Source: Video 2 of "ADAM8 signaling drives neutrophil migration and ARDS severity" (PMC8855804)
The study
The authors delete or block ADAM8 in mice and in isolated neutrophils, and test what this does to neutrophil behaviour and to lung inflammation.

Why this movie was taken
It looks at neutrophils inside the lung of living, anaesthetised, ventilated mice, by 2-photon intravital microscopy through a thoracic window. MRP8-Cre x mTmG reporter mice: neutrophils are eGFP (green), other lung cells tdTomato (red). Conditions are baseline, or LPS given into the trachea plus either BK-1361 (a cyclic peptide that blocks ADAM8 multimerization) or a linear control peptide of the same amino acids; the LPS mice are imaged about 3 h after LPS. The file opens with a title card; the last frame is labelled LPS + control peptide (left) and LPS + BK1361 (right). Where baseline appears is unsure. Neutrophils were tracked over 30 min; the frame interval is not given. Scale bar 50 µm.

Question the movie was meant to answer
How do neutrophils behave in the lung at baseline and after LPS, and does blocking ADAM8 make a difference?

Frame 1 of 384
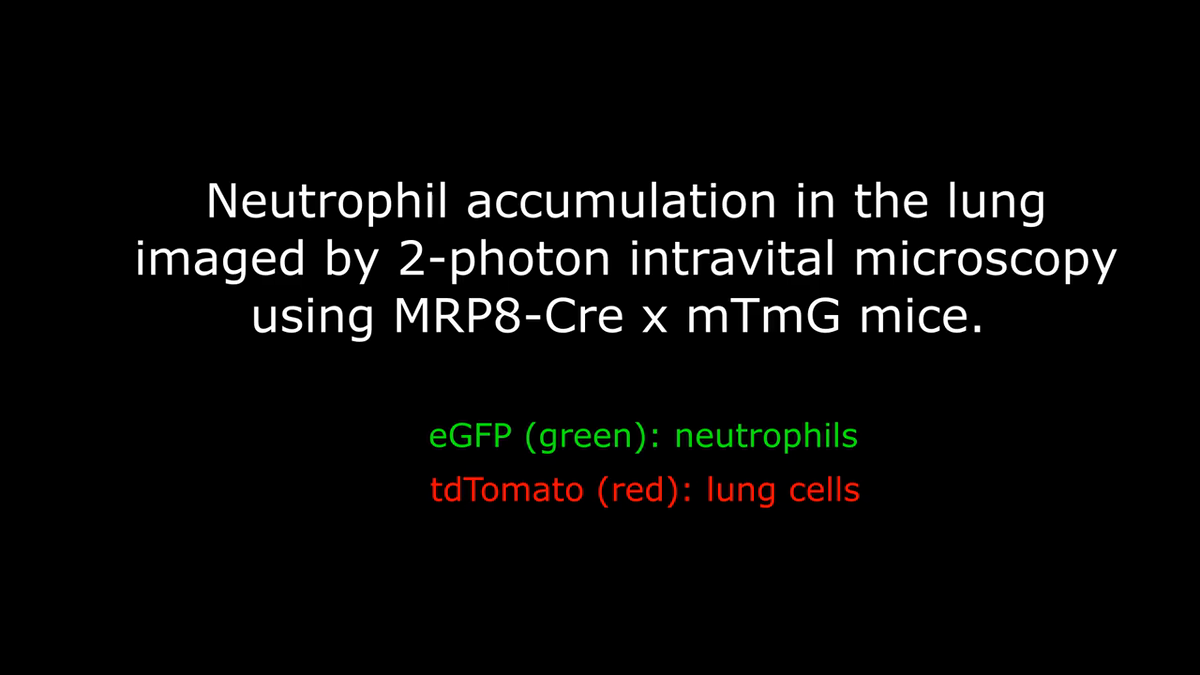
The system is the lung's alveolar wall, where a dense capillary net wraps thin-walled air sacs and neutrophils must squeeze through segments often narrower than themselves. From other work, this holds a marginated pool of slowly transiting neutrophils even in a healthy lung. LPS in the airspace is sensed mainly by alveolar macrophages and epithelium, whose cytokines and chemokines make neutrophils stiffen, adhere, crawl and eventually cross into the interstitium and alveoli.

ADAM8 is a metalloproteinase-disintegrin that activated neutrophils carry on their surface. It can cleave surface proteins, including adhesion molecules in some settings, and its activity depends on multimerization, the step BK-1361 blocks. The linear peptide controls for amino acid composition. If ADAM8 normally restrains or promotes neutrophil retention or migration, blocking it should change how many cells gather, how long they stay or how they move.

Cre driven by the MRP8 promoter switches cells from membrane tdTomato to membrane eGFP, so eGFP reports mainly neutrophils (possibly a few other myeloid cells), while tdTomato outlines the remaining lung cells.

No tissue is visible yet: this title card names neutrophil accumulation as the subject, but gives no evidence about neutrophil number, location or movement in any condition.

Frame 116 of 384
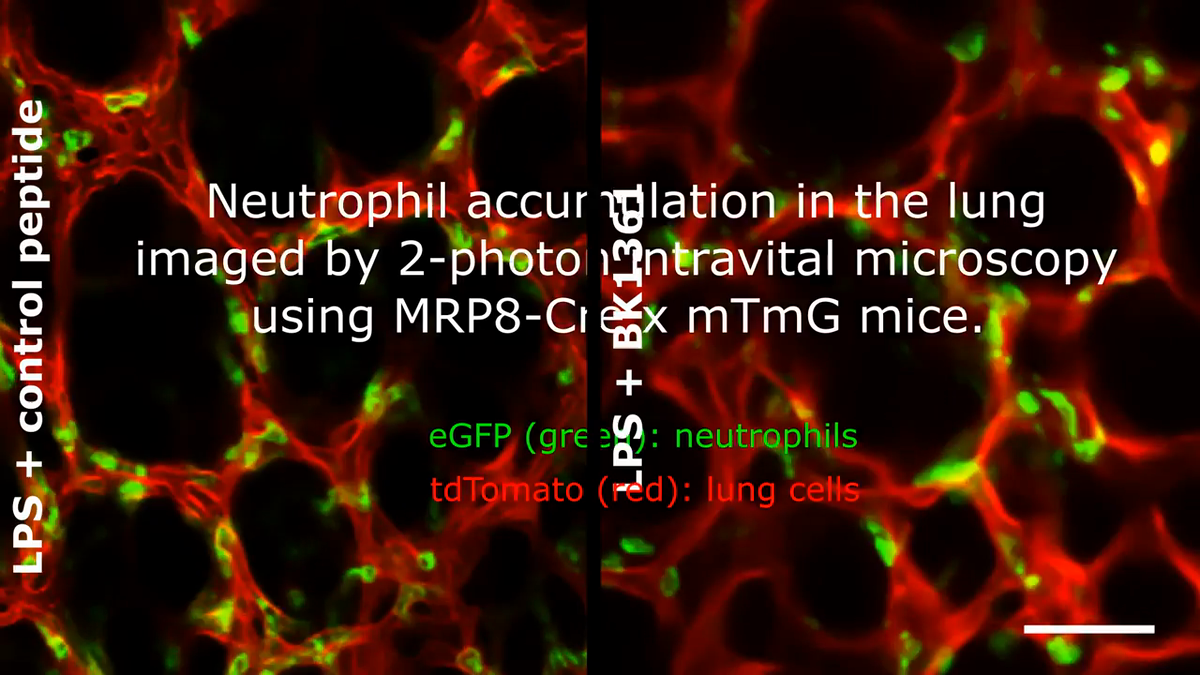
About three hours after LPS, neutrophils are lodged along the alveolar walls in both lungs, now shown side by side. The eGFP cells sit in the tdTomato septa and at the corners where walls meet, while the airspaces are mostly dark. This fits cells held in the capillary net, or just outside it, by stiffening and adhesion, with few yet in the alveoli. Without a vessel label, though, intravascular and interstitial cells cannot be told apart.

The two fields hold similar numbers of neutrophils. In the control-peptide lung many show ring-like outlines from membrane eGFP. With BK-1361 they look patchier, some stretched along walls or grouped at junctions, as expected of cells moulded to narrow capillaries or crawling. Similar numbers give no sign at this time that blocking ADAM8 has cut recruitment or retention, but this is one field per condition, partly covered by text, and the softer focus in the BK-1361 field could hide or merge cells.

This single tissue view shows no movement, and no baseline has appeared yet.

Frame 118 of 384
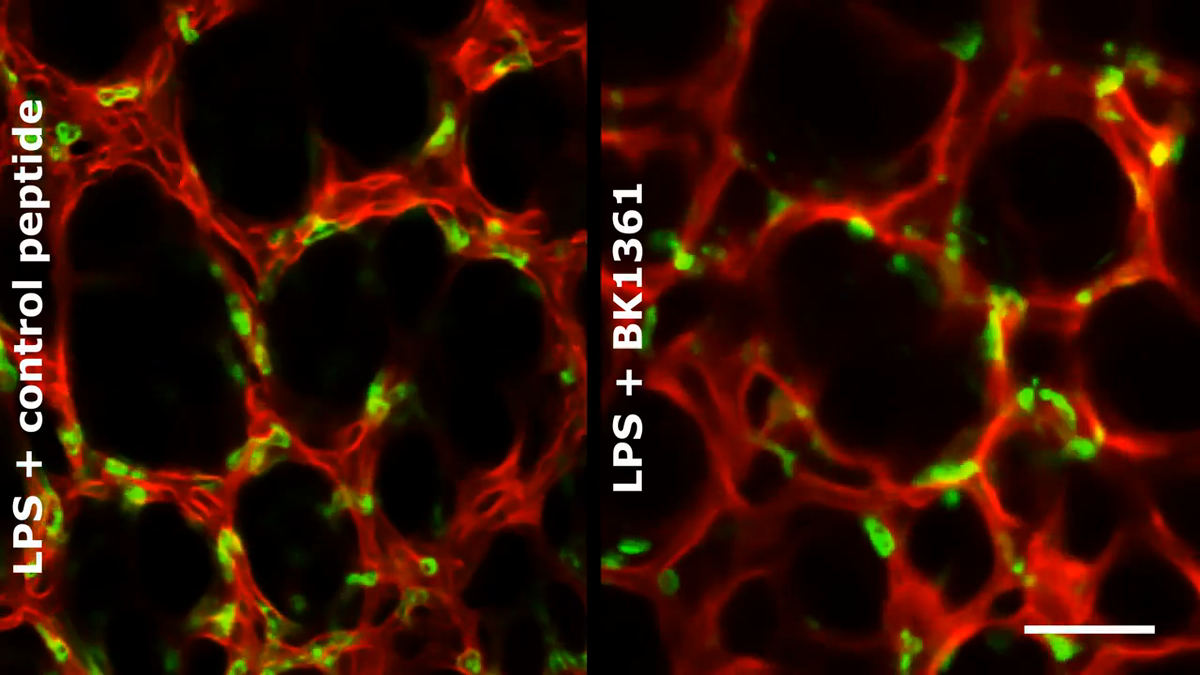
Over this short step the control-peptide neutrophils stay lodged: each cell along the central alveolus's septa keeps its place and nearly its shape. That fits cells arrested by adhesion, or by being stiff and wedged in narrow capillaries, though the unknown interval means slow crawling cannot be excluded.

In the BK-1361 lung, most larger neutrophils also hold their positions. Beside the central alveolus, a rounded cell and the arc-shaped one next to it remain separate bodies with only small changes of outline. Other eGFP patches appear or brighten along the upper alveolar wall, but the tdTomato septa change in the same step, so breathing or a focal shift probably brought these cells into view; I would not call this recruitment.

With the tissue unobstructed, the two fields still look alike in neutrophil number, roughly 35 to 40 bright bodies each. Whether ADAM8 blockade alters retention or motility needs longer tracks.

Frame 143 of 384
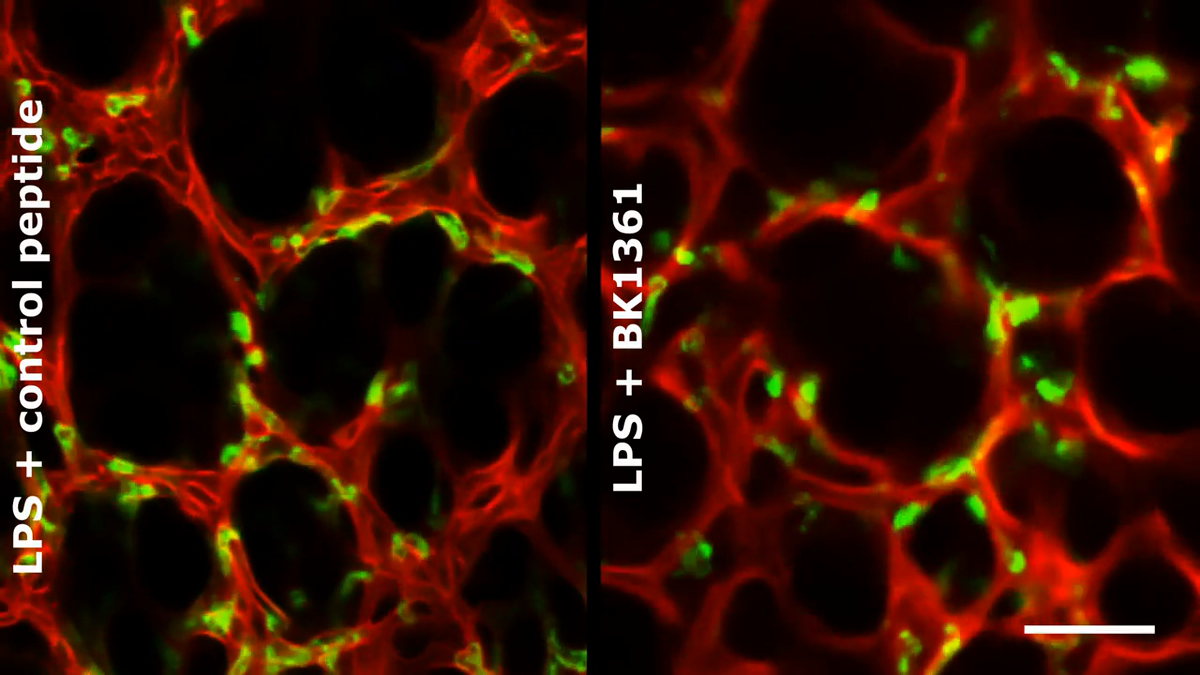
Neutrophils in both LPS-treated lungs are now seen to be moving within a persistent population. In the control lung most cells stay lodged, but some rearrange: cells lengthen along the septum above the central alveolus, those on its left wall respace, and one at an upper wall stretches thin along the septum and fades. "Arrested" was therefore too strong; slow crawling or intermittent release from capillaries fits better.

With BK-1361, the curved group beside the central alveolus compacts into a clump, then breaks into smaller pieces. A neutrophil on the short septum above holds still, then shifts toward the junction and is no longer separate, probably having joined the cells there. Others settle on the alveolus's far wall and persist. Neutrophils can thus still deform, cluster and apparently migrate with ADAM8 blocked. The blocked field is the more changeable, perhaps reflecting weaker retention. Its septa hold their focus better than the control's, so focal shifts alone cannot explain the difference, although single cells may still move in depth.

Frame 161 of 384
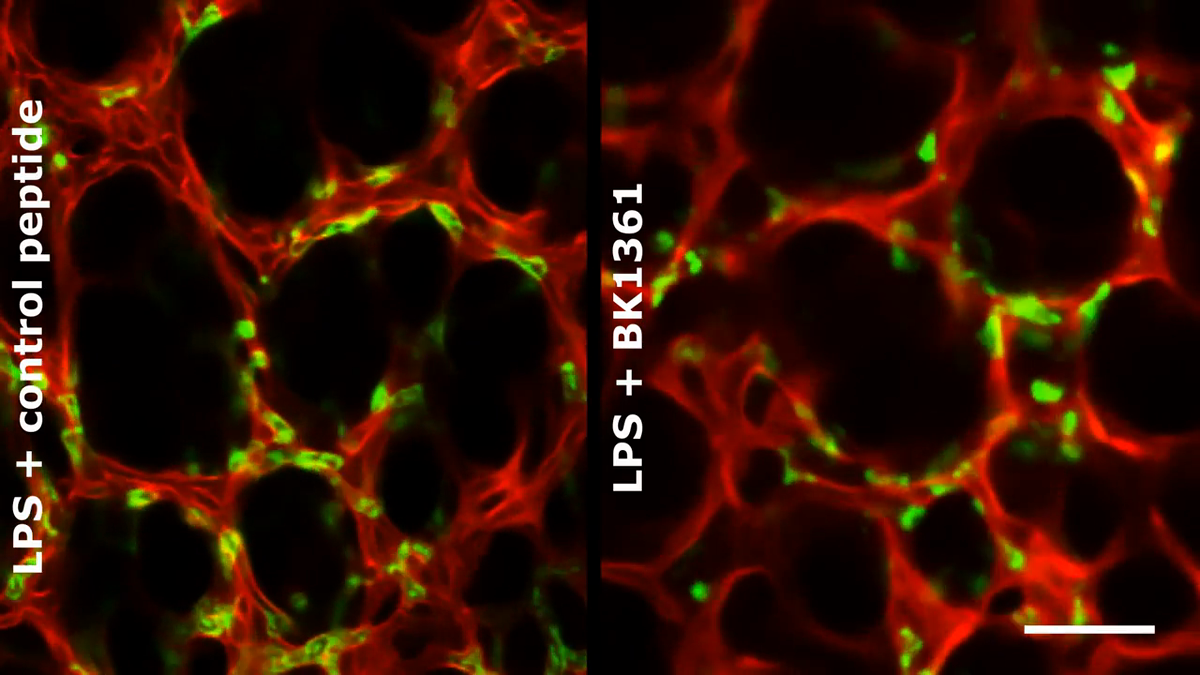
Neutrophils crawl along the alveolar walls in both lungs, so ADAM8 blockade does not abolish motility and is not needed to release it. With BK-1361, a cell on the central alveolus's left wall holds its place for most of the interval, then elongates and slides down the septum, as expected of a cell released from a hold-up and moulded to a narrow path. The compact group on the lower wall spreads into a string. Above the alveolus, one neutrophil seems to advance step by step along the branching septum to the neighbouring wall, though it fades midway, so its identity is probable only. At the right-hand junction one cell stays wedged while others thin out, then a fresh group lines the adjoining septum.

In the control lung, most cells keep their sites, but one on the septum at lower left crawls nearly 30 µm toward the next junction, passing a lodged neighbour, then shrinks and fades. Cells on the central alveolus's left wall also lengthen toward the junction below it.

Cells relocating along the walls weaken my reading of changeability as poorer retention; a larger crawling fraction is equally possible, and the interval's length is unknown.

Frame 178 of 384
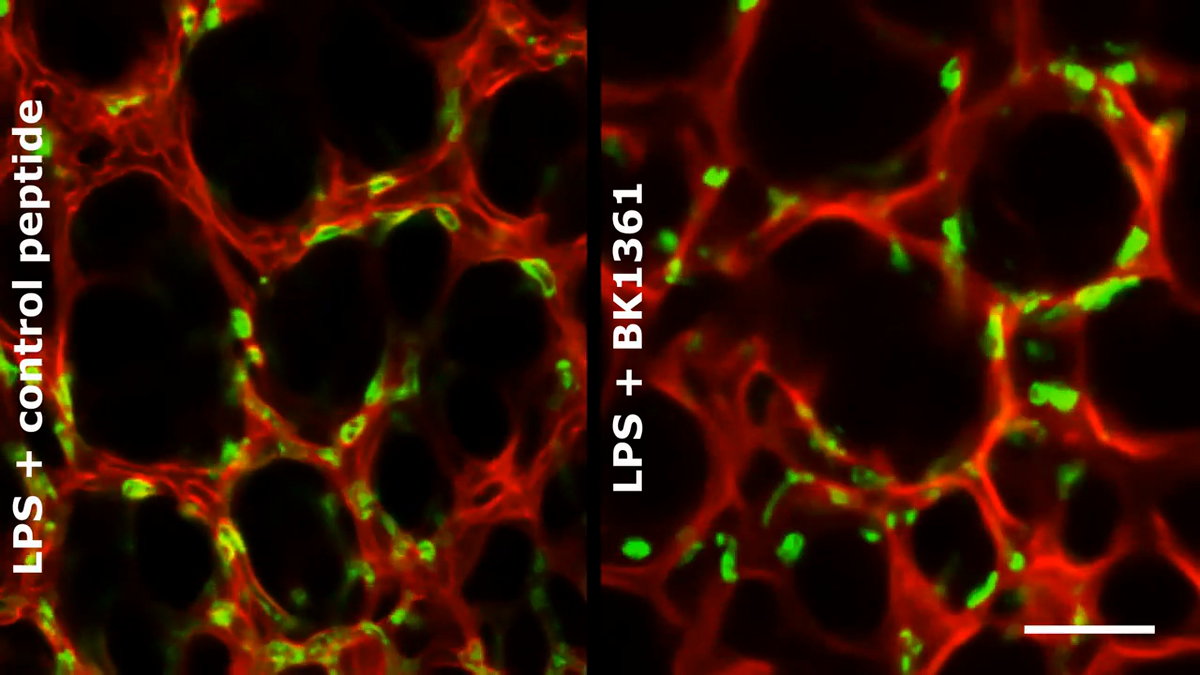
Neutrophils in the BK-1361 lung keep moving and now meet one another, so deforming, crawling and cell-cell contact all survive ADAM8 blockade. Two cells in the small space right of the central alveolus draw together over several steps, touch in an L shape and end as one compact clump. On the septum above them, the group splits in two. The left part then dwindles quickly while the right part stretches along the wall, suggesting crawling along a shared path, although loss from the focal plane could contribute. The cell on the adjoining septum stays lodged throughout, so holding and moving cells lie side by side.

At lower left, several compact neutrophils appear and persist over dark areas. They may have entered airspaces, but walls out of focus could also hold them.

Control neutrophils mostly keep their sites; the string below the central alveolus thins late, and a cell becomes distinct on the neighbouring septum. The blocked lung still looks more mobile, but faster crawling and weaker adhesion remain unseparated.

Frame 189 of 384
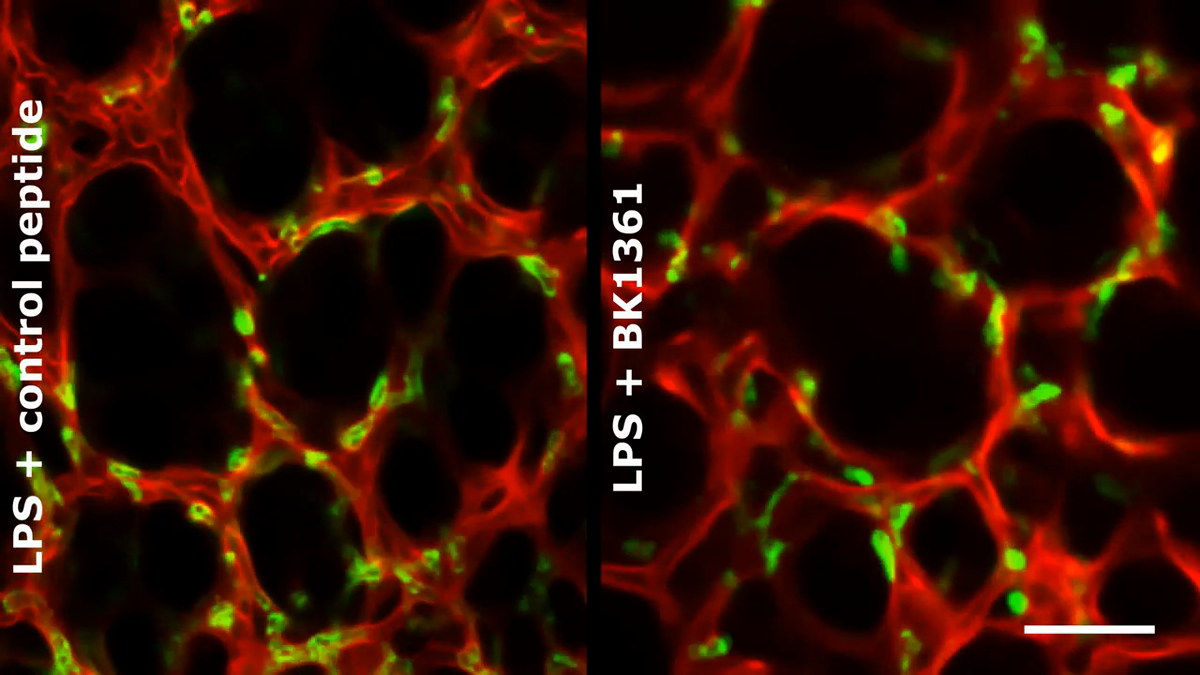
Neutrophils in the BK-1361 lung are changing shape as they move between walls, so they still polarise and probably pull themselves along with ADAM8 blocked. Below the central alveolus, a compact cell appears beside the junction, moves to the descending septum over several steps and flattens along it. A second cell arrives at the top of that septum late, probably from the string on the lower wall. To the right, the clump stays compact for most of the interval, then quickly puts out projections and stretches toward the junction. The stretched group above it first shortens, then thins around the wall's bend. The neighbouring lodged cell still does not move.

Most of the compact cells I thought might be in airspaces have faded or shifted, which weakens that reading; they could have left the focal plane.

Control neutrophils largely keep their sites. Late losses and lengthening there coincide with a change in septal detail, so focus may explain some. Whether ADAM8 blockade speeds crawling or loosens adhesion remains open.

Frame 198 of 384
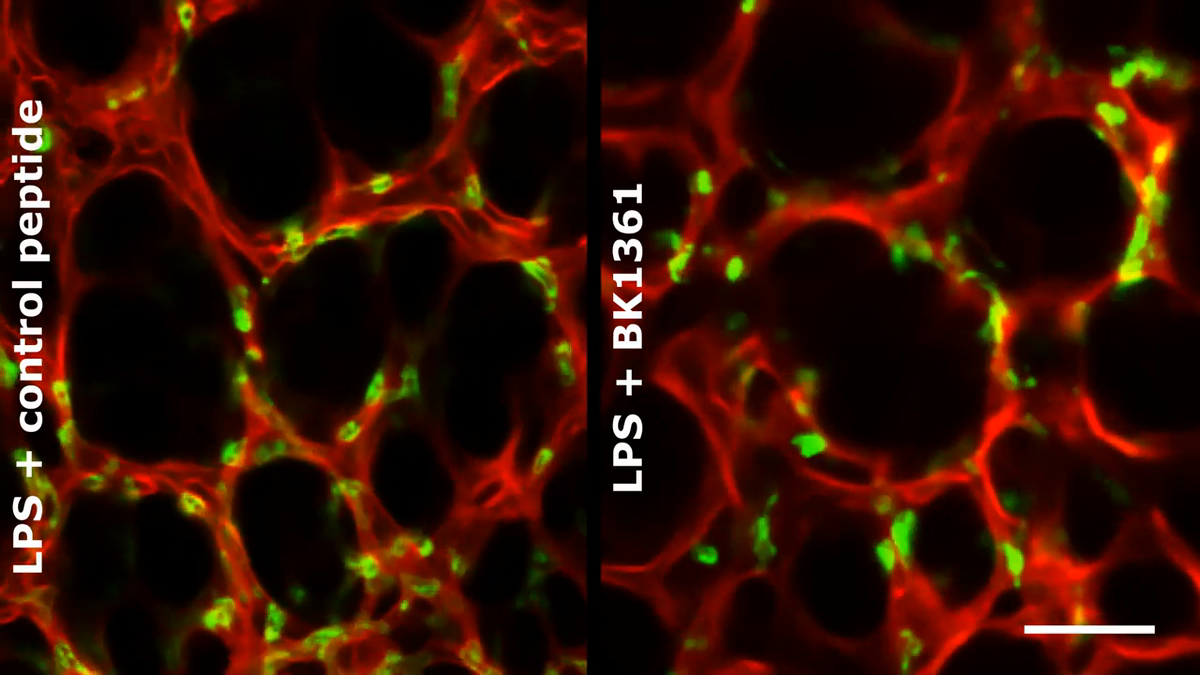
Neutrophils again crawl clearly along alveolar walls in both LPS lungs, so movement is not special to the blocked one. In the control lung, a cell at the junction below the central alveolus holds still, stretches onto the septum beside the lower alveolus, then gathers itself further along, roughly 15–20 µm away. Its neighbour on the oblique septum shortens in place, and most others stay lodged, as expected if release from adhesion or a tight capillary is intermittent.

With BK-1361, a neutrophil on the central alveolus's lower wall stretches, travels about 20 µm away from the descending septum and ends compact, a cycle that suggests active crawling. Over the same interval the two steps are similar, which weakens my faster-crawling idea, though these are single cells. The clump at the right bends, then mostly disappears, by departure or focal loss, while signal lengthens along the neighbouring alveolar wall. The adjoining cell remains lodged.

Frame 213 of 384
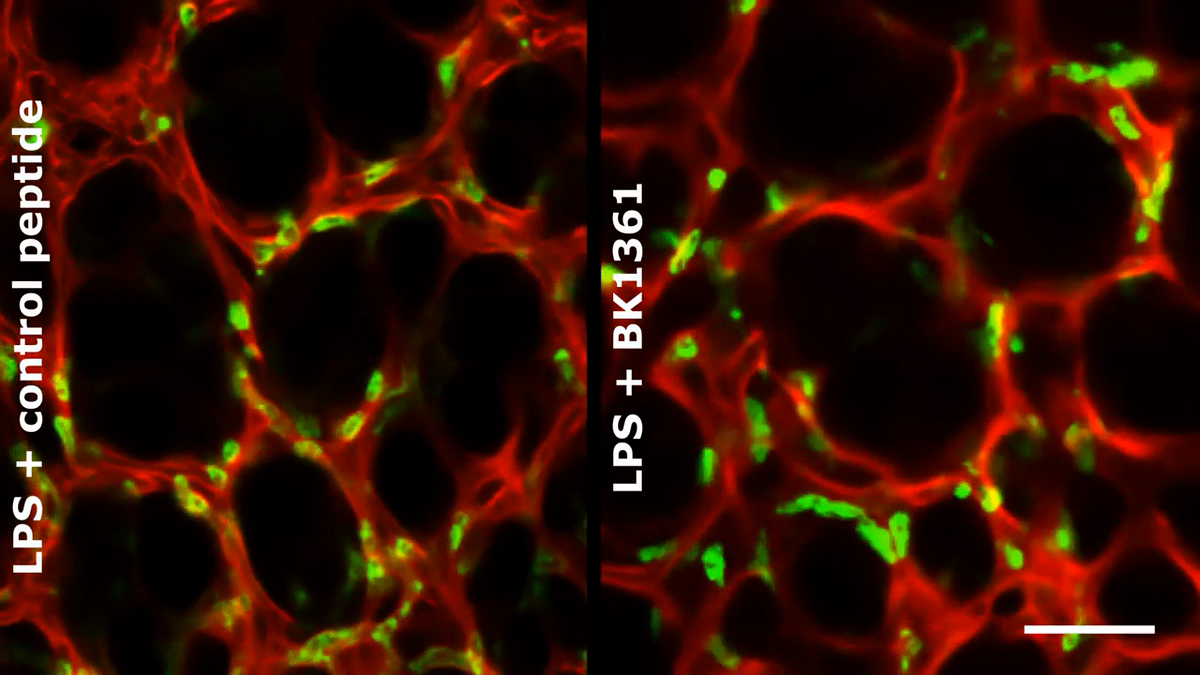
Neutrophils in the BK-1361 lung now gather from several routes into a chain, so they can still follow one another and make contact with ADAM8 blocked. Below the central alveolus, a faint branching string lengthens and then thins. Separate cells meanwhile appear along the rim of the small alveolus beneath, elongate and, late and quickly, join the pair on the descending septum as one continuous line. A shared capillary path could produce this; attractants released by neutrophils, which drive swarming in other tissues, are another possibility, untested here.

On the next septum, the group swells and then shrinks while an elongated neutrophil climbs about 10 µm to the junction, rounds up and stays, so this gathering is temporary. The long-lodged cell on the central alveolus's right wall still holds, while the stretched group above it has largely gone.

Control neutrophils mostly keep their sites. On the right-hand alveolus's wall, one cell separates midway from a flattened group, shifts along the wall, and both then fade step by step, by leaving or sinking out of focus. The blocked lung again looks busier, but one field cannot separate more frequent crawling from looser adhesion.

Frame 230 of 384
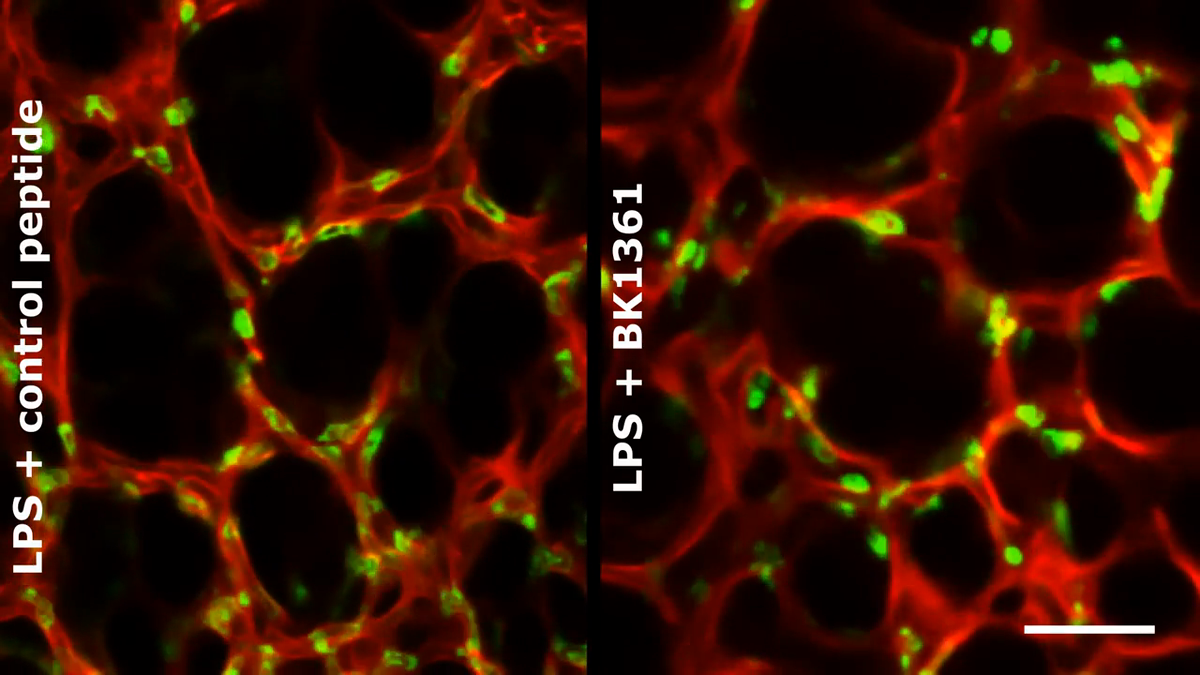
Neutrophils in the BK-1361 lung now disperse from the chain they had just built, so this gathering does not hold and does not grow into a lasting cluster. The chain first draws in to a compact clump below the central alveolus, keeps that form for most of the interval, then quickly breaks into small pieces. Meanwhile the round cell beside the right-hand junction elongates and crawls roughly 15 µm along the lower wall, away from the junction and toward the clump. Transient swarm-like contact or a shared capillary path still fits, while self-amplifying swarming looks less likely.

On the upper wall, another neutrophil comes into view, rounds up, then flattens along the septum, probably adhering or moulding to a capillary. The long-lodged right-wall cell pairs with a neighbour and changes shape without leaving.

In the control lung, several neutrophils gather around the upper-left alveolus and the lower string separates. Occupied sites there change about as much as in the blocked lung over this interval. Control septa shift more in focus, which inflates that change, so the mobility difference is not clear here.

